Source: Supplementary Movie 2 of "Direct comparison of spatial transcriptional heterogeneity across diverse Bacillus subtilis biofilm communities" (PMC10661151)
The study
The authors grow the undomesticated B. subtilis strain NDmed as different surface-associated communities (a swarming model on soft agar and a static liquid model), and compare gene expression between regions of each by RNA-seq and fluorescent reporters.

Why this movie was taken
It gives visual context for the swarming model. Strain GM3924 (NDmed carrying hag-promoter Gfp and tapA-promoter mCherry fusions) was inoculated onto a 10 cm agar plate and filmed with a binocular microscope (Axio Zoom V16) in brightfield relief contrast. The image is greyscale; grey levels are not reporter signal. The paper's standard swarming assay uses a 2 µl drop at the centre of synthetic B-medium with 0.7% agar and glucose, at 30 °C. The frame is a strip of three adjoining fields, with black margins where they do not align. The printed clock, read as hours:minutes, runs from 00:00 to 22:30, about 5 min per frame. Scale bar 500 µm. Structures are not labelled.

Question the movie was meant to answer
What happens on the agar surface, at and away from the inoculation site, and when?

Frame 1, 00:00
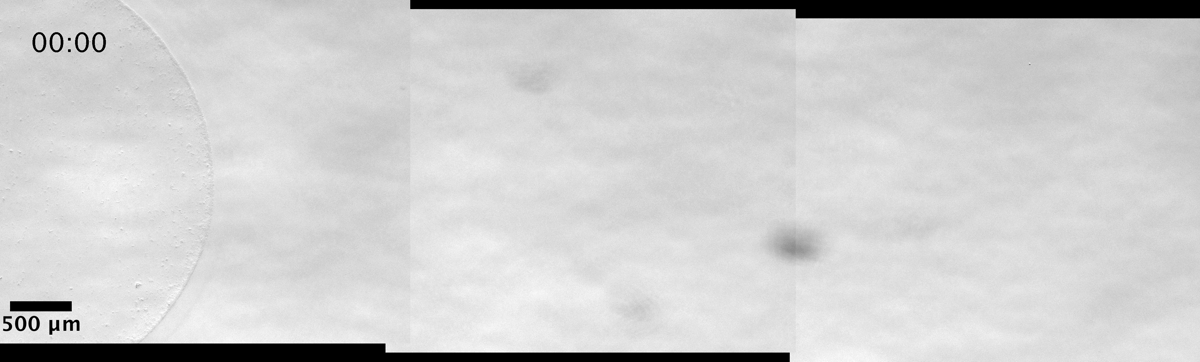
The system is a founding population of *Bacillus subtilis* NDmed placed on soft, wet agar, where it can either stay and build a dense colony or leave and colonise the surface. Leaving normally depends on flagella, whose filament is built from the *hag* product flagellin, and on surfactin, a secreted lipopeptide that lowers surface tension so a thin liquid film can spread and carry swimming cells. In other work on this species, swarming begins only after a lag, while cells multiply, make more flagella and accumulate surfactant, and on synthetic B-medium the swarm often advances as branching dendrites (PMC5296600). Cells that stay can switch on the *tapA* operon, which makes the TasA amyloid fibres of the matrix. The movie asks when growth, spreading and thickening occur at the drop and several millimetres away; relief contrast reports surface height and texture, not promoter activity.

At 00:00 the community is still only an inoculum. The deposited cells lie within the drop's footprint, bounded by a smooth, thin arc, with scattered specks inside and along it that are probably small cell clumps. A second, barely visible arc already runs parallel to this rim about 0.12 mm outside it. It is probably the edge of a thin wetted or surfactant-bearing zone around the drop, although one frame cannot say whether it moves. Roughly 8 mm of agar beyond shows no branches or colonies; its blurred dark patches are out of focus and not evidence of growth. Neither swarming nor visible matrix structure has begun.

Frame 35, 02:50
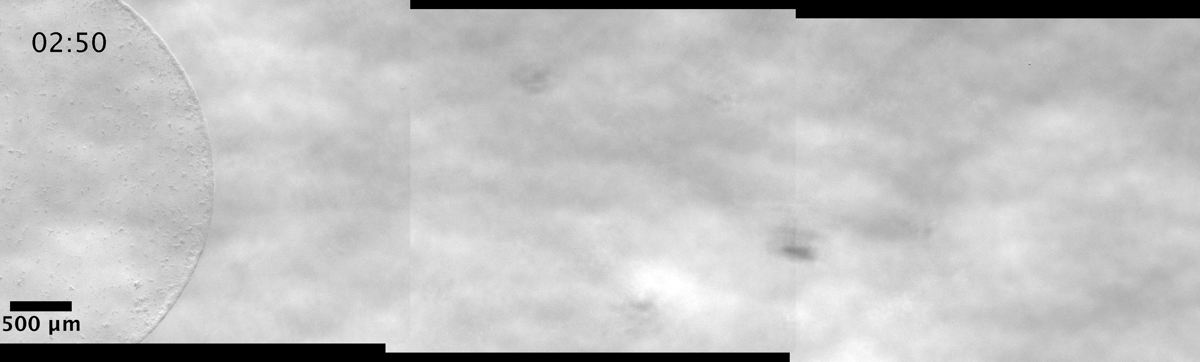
The inoculum is still in its cellular pre-swarming lag, but something it releases is already spreading over the agar. The faint arc outside the drop moves steadily outward, from about 0.12 to 0.37 mm beyond the rim, at roughly 0.09 mm/h, and keeps the drop's curvature. It is probably the edge of a surfactin ring: the authors' legend for this movie describes one starting within the first hour. Slow outward soaking of water from the drop could also contribute, and relief cannot identify the molecule.

The cells themselves stay put and are probably multiplying where they were deposited. Specks inside the footprint become steadily more numerous, not quite doubling in density, and stand out more in relief, with most of them just inside the rim. This fits founder cells growing into small clumps, with more of them at the rim because a drying drop tends to carry cells to its edge. Liquid soaking into the agar could also make existing clumps stand out, so relief alone cannot give a growth rate.

The rim looks crisper but has not moved in almost three hours, so wetting starts long before the population spreads. Probably surfactin and the number of flagellated cells are still too low for a film thick enough to carry cells. Farther out, the shifting bright and dark patches are diffuse and have no front, more like condensation or changing illumination than bacteria.

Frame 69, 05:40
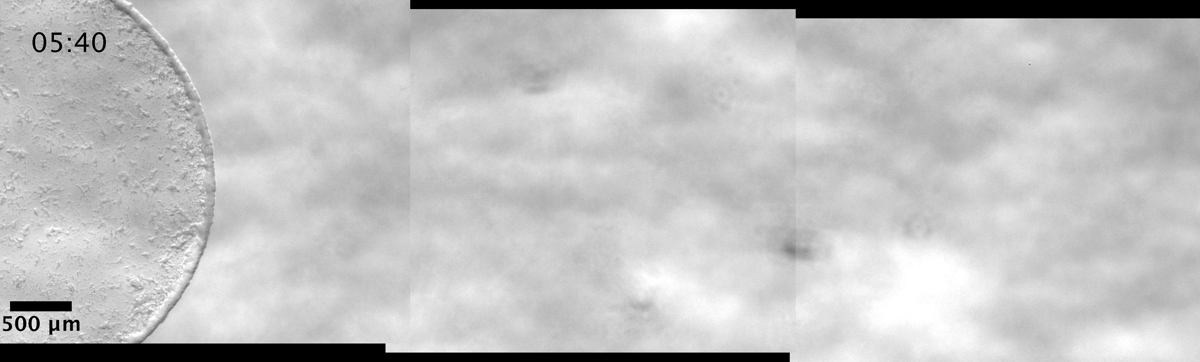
The founder population is now clearly growing in place. Its clumps multiply, enlarge and begin to join into irregular patches, and from about 04:15 the cells along the edge build a continuous raised ridge that keeps thickening to 05:40. Earlier I could not separate growth from liquid soaking into the agar. Relief that accelerates for hours and adds new material now favours cell division, probably with clumps becoming visible as they pile up into small microcolonies. The rim leads probably because the drying drop left more cells there, and edge cells also draw nutrients from untouched agar outside.

The ridge has thickened while its outer edge has barely moved, so the community is gaining biomass but not yet swarming. The faint ring ahead of it tells a second story: it creeps at about 0.09 mm/h until roughly 05:00, then speeds up to about 0.25 mm/h and stands 0.77 mm beyond the rim at 05:40. It accelerates just as the ridge thickens, as expected if more cells release more surfactin. Other work describes rising cell density triggering more surfactin production (PMC4616241), which would steepen the rise, but this movie reports neither surfactin nor its genes. The agar beyond the ring is uncolonised; its brightening patch several millimetres away is diffuse and unconnected to the rim, so it is probably condensation or lighting.

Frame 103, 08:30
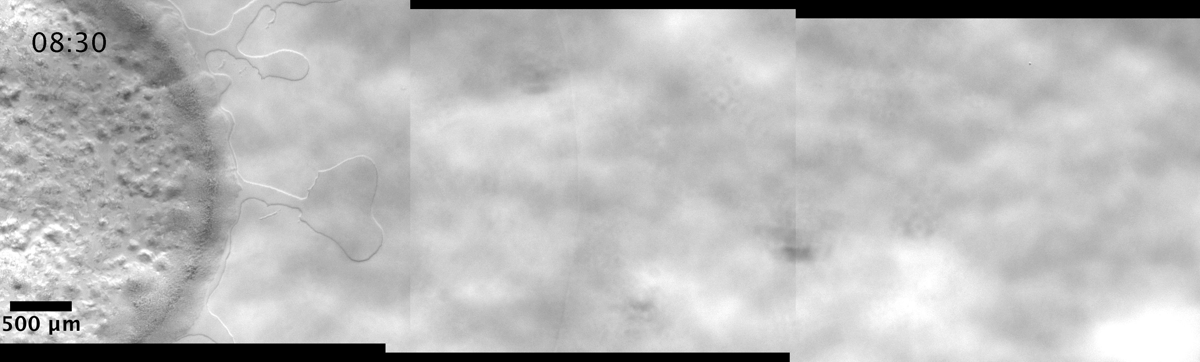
The population has ended its lag and begun to swarm. The faint ring announces this: it speeds up to about 0.7 mm/h by 07:00 and to more than 1 mm/h by 08:00, so surfactin output has probably climbed steeply before any cells leave. Other work on B-medium also sees a surfactin zone spread before buds burst from the colony edge, although only minutes before (PMC5296600), whereas here it leads by hours.

The cells follow. First the ridge broadens, then a thin film creeps just past the old rim, plain by 07:35. By 08:00 that film has broken into separate buds, and the one near mid-rim extends from about 0.6 to 1.4 mm beyond the rim by 08:30, roughly 1.6 mm/h, into ground the ring has already crossed; the ring is then 3 mm out. Growth at the edge alone could hardly move the bud that fast after hours without advance. Lowered surface tension, with water drawn from the agar, probably lets a thin film carry flagellated cells outward. An even front gives way to fingers, as surfactant-driven films can.

The main dendrite now has a broad, lobed head on a neck narrower than the earlier bud, so liquid has probably drained forward, and the lobes may be an early tip split.

Meanwhile, cells staying behind merge into a continuous, lumpy layer, and the sharp ridge becomes a wide granular band. Matrix could contribute, but relief cannot show it.

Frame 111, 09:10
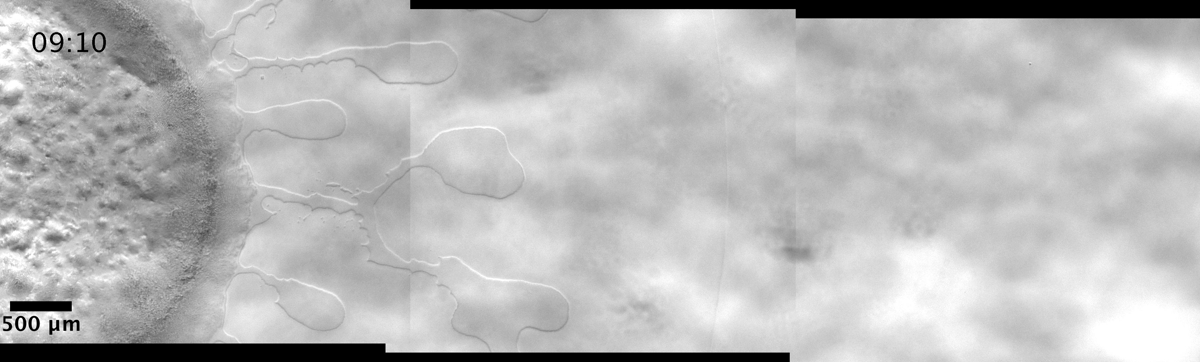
The swarm has gone from one leading dendrite to several, and its tips are splitting. By 08:45 the lobed head has become two daughter branches, confirming the suspected split, and the lower begins forking again by 09:05. Tips advance at roughly 2.3 mm/h, faster than before, while delayed buds along the rim elongate into their own fingers. Neighbours remain separate, perhaps because surfactant or liquid flow from each discourages merging. The main stem narrows behind its broad tips, supporting forward drainage. In related swarms, highly motile cells concentrate at tips (PMC5296600), but individual cells are not resolved here.

The faint ring, now an almost straight line at this distance, keeps ahead of the tips. It advances about 1.2 mm, at 1.8 mm/h, so the faster tips narrow its lead from about 1.6 to 1.3 mm. It is probably the edge of a surfactin-bearing liquid film that wets the path, not cells: in the companion reporter movie of this same field (Supplementary Movie 3), *hag*-promoter Gfp fills the dendrites but does not rise above background between them and the line.

Meanwhile the founding community keeps thickening into coarser mounds, and its rim becomes grainier.

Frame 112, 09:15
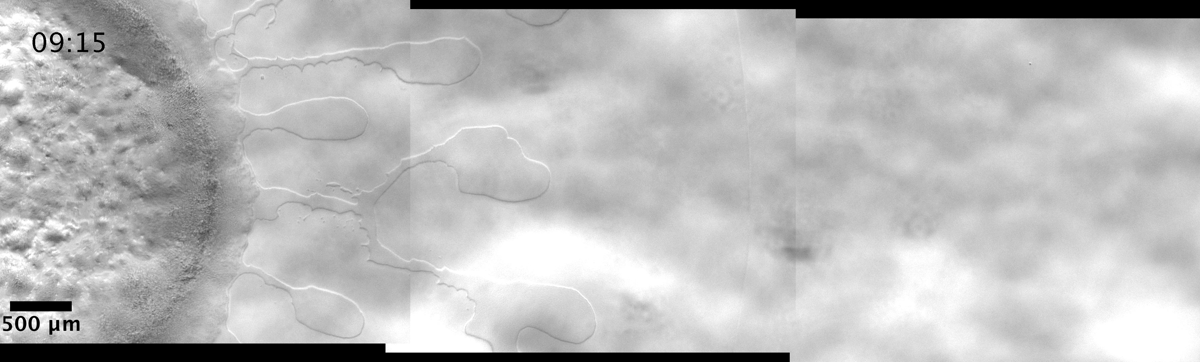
The swarm keeps extending its dendrites by moving the fluid film outward. The two daughter branches of the main dendrite gain about 0.2 mm in five minutes (roughly 2.5 mm/h), while the shorter fingers gain about 0.15 mm. The longer branches may lead because they draw on a larger supply of liquid and cells, or lie farther from the depleted founder zone.

Behind each leading tip the branch margins pull inward and become crinkled. The upper daughter's head loses width at its rear as its front pushes on, and the lower daughter's shoulder flattens into a narrower neck. Film is therefore withdrawing as well as spreading, which strengthens the case for forward drainage; the crinkles are probably places where the margin catches on the agar. The upper head now bears a shoulder beside its advancing lobe, perhaps an early split.

The faint line ahead advances at a similar pace, as expected if it is a surfactant-driven wetting front. The new diffuse glare between the branches has no margin and is not growth.

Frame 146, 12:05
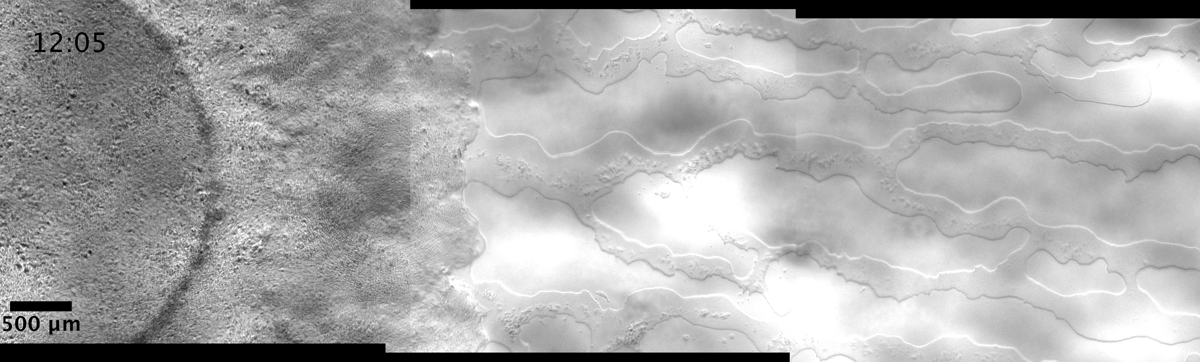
The swarm is now spreading in two waves. Dendrite tips run at roughly 3 mm/h, still forking and trailing the wetting line by just over 1 mm; the line leaves the field at about 10:35 and the leading tips by about 11:10. Behind them a dense, grainy sheet advances from the founder rim, slowly until about 09:50 and then at about 0.7–0.8 mm/h, some 1.9 mm in all. It swallows the short fingers and stems and fills the gaps between them, whereas neighbouring dendrites farther out mostly remain separate.

The sheet is a moving mass, not just an advancing edge. Its surface grain drifts outward everywhere, starting beside the rim and reaching well inside the founder zone by about 10:50. By 12:05 it moves at about 0.2–0.3 mm/h there, 0.5 mm/h just outside the rim and 0.9 mm/h near the front. Speed rises in proportion to distance from the drop's centre, so the layer is stretching evenly, its area doubling in about 1.5 h. Growth throughout the sheet, pushing cells outward, could nearly supply this: the generation time of a related strain in liquid B-medium at 30 °C is 110 min (PMC5296600). Added liquid probably helps.

The founder mounds flatten from 09:15, most strongly between about 09:50 and 10:40 as the flow reaches them, leaving a finely pitted layer. Loosely held founder material is therefore being drawn outward across the old rim, which stays fixed as a mark beneath the stream.

By 12:05 the dendrites, which do not drift, also contain granular patches near their margins, perhaps cells starting to pile up.

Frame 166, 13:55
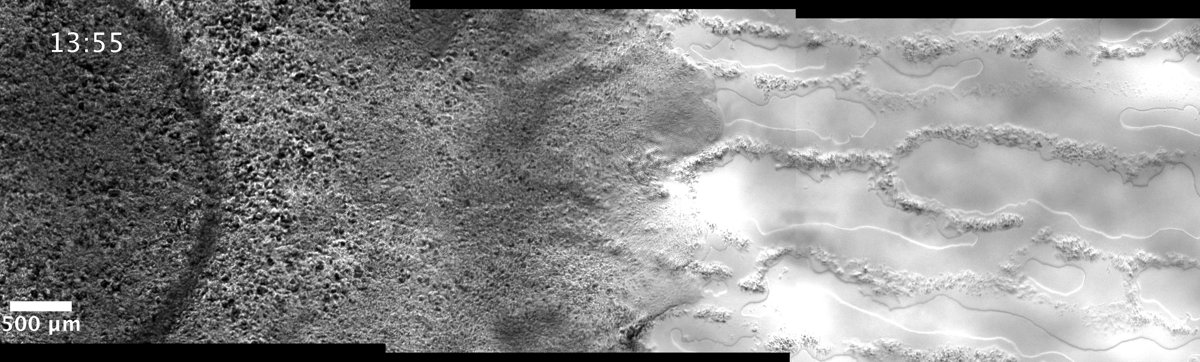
The swarm is now building biomass over the ground its dendrites opened. The dense sheet keeps advancing, by about 1.5 mm at roughly 0.8–1.1 mm/h, slightly faster than before, and overruns the dendrites' inner parts. Its grain still streams outward, fastest near the front at up to 1.1–1.4 mm/h. From about 13:30, however, this flow dies away at the centre: by 13:50 the founder zone and the old rim have stopped while the front still moves. The oldest part has probably become too thick, dry or cohesive to flow, or has stopped growing; relief cannot tell which.

Ahead of the sheet, the granular patches confirm the suspected piling up: they multiply inside the dendrites and join from about 12:40 into rough, nearly continuous cords. Because the cords form far ahead of the sheet and do not drift, cells are probably dividing in place and stacking into layers, perhaps helped by thinning liquid. In other work on swarming *B. subtilis*, dendrites likewise begin as a monolayer and later become multilayered (PMC5296600).

The smooth film around the cords also creeps sideways, shrinking or closing several bare gaps, so neighbours no longer stay strictly separate.

Behind the front, the sheet grades from fine grain to coarse mounds and pits at the founder site, which roughens again while its rim remains a dark band. This older region is probably thickening; its darkening fits, though matrix production cannot be read from relief.

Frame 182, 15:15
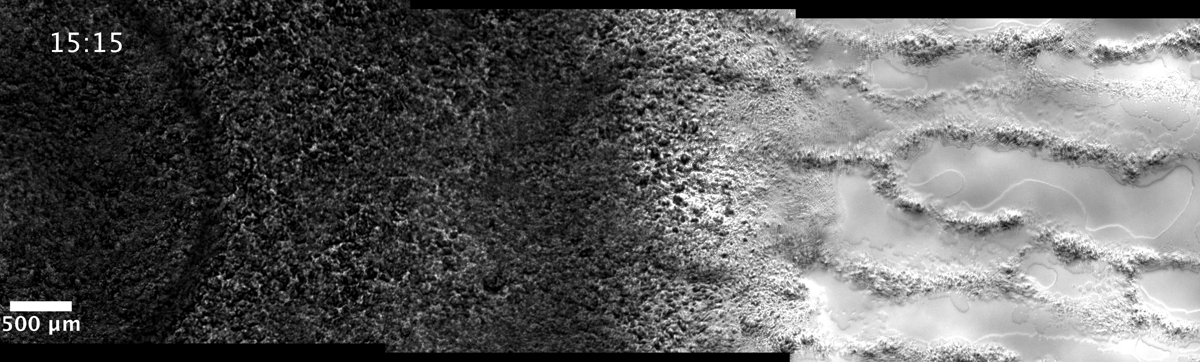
The swarm is shifting from covering ground to thickening on it, and the change spreads outward as a wave. The dense sheet gains roughly another 1 mm, fast at first (about 1 mm/h) and distinctly slower after about 14:40. Behind its front the outward streaming shuts down ring by ring: about 0.7 mm beyond the founder rim by 14:00, 2 mm by 14:30 and 4 mm by 15:10. At 15:15 only a belt near the front still creeps, at about 0.4 mm/h. The sheet's lobed, sharp front fades into a grainy gradient as it meets film already holding cells, so the two waves are merging.

Within about an hour of the flow slowing, ground that was bare or finely grained at 13:55 carries coarse mounds and pits. Once the flow stops, individual pits hold their positions while deepening, so the layer is now building up locally instead of stretching. Darkening spreads outward from the oldest region while the dendrites stay bright, consistent with thicker, more opaque biomass; the founder rim remains a fixed, darker band.

Ahead, the cords broaden and roughen without moving, supporting growth in place. The film between them keeps closing bare gaps, and fine granules now appear there too, so cells are probably accumulating between the original branches.

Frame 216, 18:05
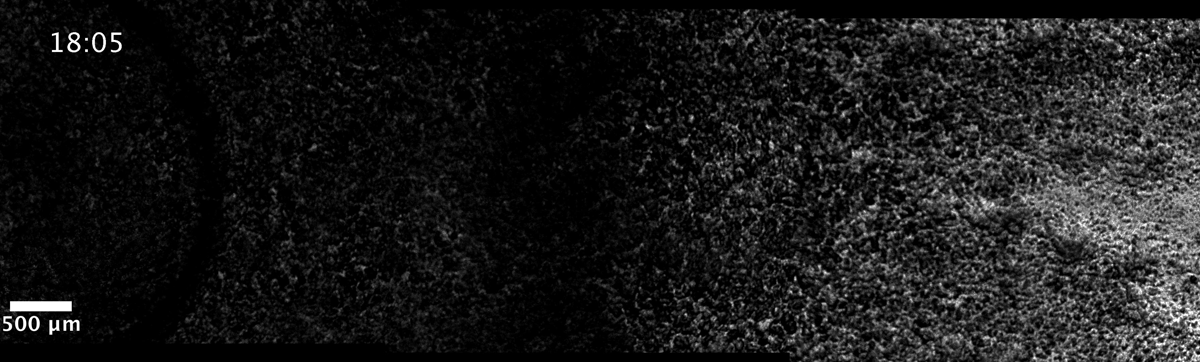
The swarm is completing its confluent cover, increasingly by roughening in place instead of by moving. The belt of outward flow near the sheet's front slows from about 0.4 mm/h and stops by about 16:30. Yet the boundary of coarse texture keeps travelling, about 3 mm to the outer end of the field, at about 1.1 mm/h and somewhat faster after 17:00. The ground it crosses holds still: the cords keep their places and become indistinguishable by about 17:35 because the ground around them roughens to match. This boundary is therefore mainly a wave of local thickening, probably of cells the dendrites and their film had already delivered.

Some film is still moving where gaps remain. The edges of the last smooth gap close inward from both sides until about 17:15, fine radial streaks line its inner end, where grain creeps outward at about 0.2 mm/h until about 17:00, and the gap's surface becomes finely grained by 18:05. Liquid and perhaps cells are thus still being drawn into the final bare ground. Just behind, pits hold their positions, so that layer has settled and is thickening.

Darkening follows outward, consistent with accumulating opaque biomass. The founder rim is a clear dark band, so the original drop's edge still shapes the oldest layer. Its interior changes little otherwise; matrix remains unreadable here.

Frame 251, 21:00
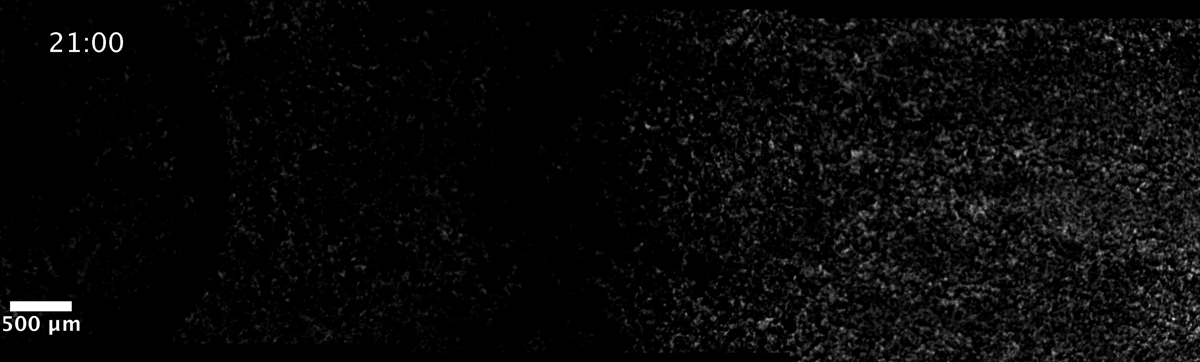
The swarm has stopped rearranging and is now maturing as a settled, confluent layer. The last finely grained ground at the outer end coarsens into mounds and pits, mostly by about 19:30, though a finer patch remains where the last smooth gap closed. After that, individual mounds there and farther in keep their positions to 21:00, with no streaks or new front, so bulk flow across this field has ended. Cells may still swim within the layer unresolved.

The whole layer also darkens, fastest until about 19:05 and then more gradually. Thicker, more opaque biomass would do this, but the slowing need not mean that growth is running down, because the image is approaching black. Nor is darkness a map of age: the outer end is brightest, as expected of the youngest ground, but a band midway along the field is darker than older ground nearer the drop, so uneven lighting between the adjoining fields probably contributes. Drying or lamp drift could add to it. The founder rim fades because its surroundings are now almost as dark. Cells could be switching toward matrix production here, but relief cannot show it.

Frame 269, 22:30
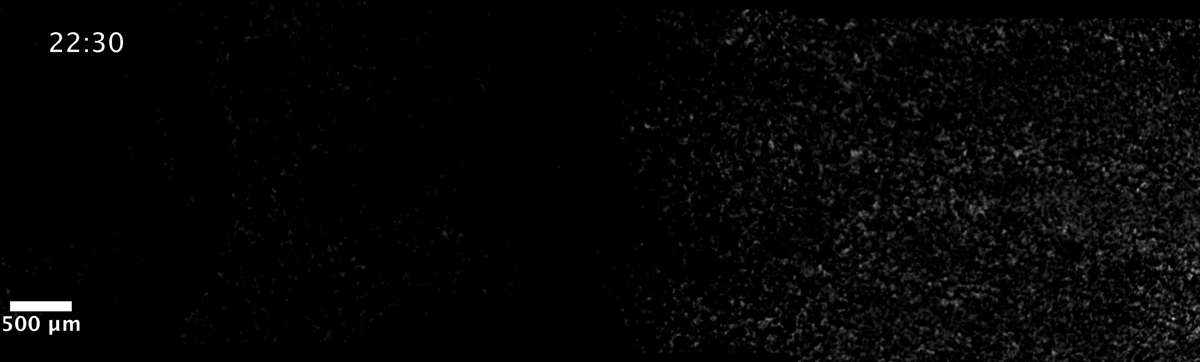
The swarm stays settled as a confluent layer, with no renewed spreading. At the outer end individual mounds and pits hold their positions for the whole 90 minutes, and the finer patch where the last gap closed persists, so this layer stays still. The picture keeps darkening slowly, and nearer the founder site it has fallen almost entirely to black. The loss of texture there is therefore a limit of the image and does not show that the surface has smoothed or the community changed. Continued thickening is possible, but a fixed pattern that mainly dims could equally reflect drying or lamp drift.

Overall, the community grew in place for about 7.5 hours while a wetting ring spread ahead of it, sent out dendrites, and then spread as a dense sheet that flowed outward from the founder site. The flow stopped first at the centre and last near the outer end, by about 16:30, and the ground was rough and confluent by about 18:00. Cells may now have moved from motility toward matrix production. Relief cannot show this, but in the companion reporter movie of this same field (Supplementary Movie 3) *tapA*-promoter mCherry is by now high across the whole field, with *hag*-promoter Gfp, a stable reporter, still bright.

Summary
*B. subtilis* colonises this agar by wetting it, then moving over it, then thickening. Until about 07:00 the founder cells stay near the drop's footprint, probably dividing, and build clumps and a raised rim. From the first frames a faint ring, probably surfactin-bearing liquid, already spreads outside the rim, at about 0.09 mm/h until about 05:00 and then ever faster. A thin film crosses the rim by about 07:35 and breaks into dendrites by 08:00. Branching tips accelerate from about 1.6 to 3 mm/h and leave the field from about 11:10. A slower, denser sheet follows at roughly 0.7–1.1 mm/h, its whole surface, founder zone included, flowing outward and stretching evenly. Ahead of it, cells pile up inside the dendrites, forming granular patches by 12:05 and nearly continuous cords from about 12:40. The flow stops at the founder site by about 13:50 and last near the outer end by about 16:30; a wave of roughening in place completes the cover by about 18:00. The outer layer coarsens, mostly by 19:30, and its mounds stay fixed to 22:30.

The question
The movie answers this well for where and when the surface is covered, but not for cell state. At the inoculation site, 00:00 shows only the deposited drop with a faint ring just outside it, and 08:30 shows a lumpy founder layer with dendrites leaving it. That layer flattens by about 10:40 as its material streams outward across the fixed rim, then roughens again and stops. Several millimetres away, at 08:30 the agar bears only the wetting ring; it carries separate dendrites at 12:05, holds thick cords ahead of the sheet at 15:15, and is confluent by about 18:00. The 22:30 frame shows a settled layer, but its darkness mixes biomass, lighting and the black limit of the image. Motility, *hag* or *tapA* expression and matrix cannot be read here. The companion reporter movie of the same field (Supplementary Movie 3) adds that *hag*-promoter Gfp fills the dendrites as they extend, and that *tapA*-promoter mCherry rises first at the founder rim, at about 14:00, and at the outer end only after about 18:00.

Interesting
The ring leaves the drop hours before any cells do and then keeps more than 1 mm ahead of the tips. It is probably a surfactin wetting front free of cells; I am fairly confident, since *hag*-promoter Gfp is not detectable between tips and line. Its acceleration from about 05:00 may report rising surfactin output. An *srfA* mutant should lack it, or show only slow water spread, added surfactin should restore it, and high-magnification imaging would show whether cells are present.

The sheet's speed rises in proportion to distance from the drop's centre, with area doubling in about 1.5 h, close to a generation time reported for a related strain (110 min, PMC5296600). Growth throughout the layer may push it, with founders supplying part of the second wave. I am confident of the flow, less of its cause, since swelling with liquid could do the same. Photoconverting founder cells and blocking growth locally would separate them.

At each distance from the drop to about 6 mm beyond the rim, *tapA*-promoter mCherry in the companion movie rises about 45–90 min after the flow has stopped there. Settling may therefore precede matrix expression, or a shared cause such as crowding or nutrient loss may drive both. I am confident of the order, not of the cause. Blocking matrix genes and asking whether the flow still stops on time would test whether matrix is needed for the arrest.

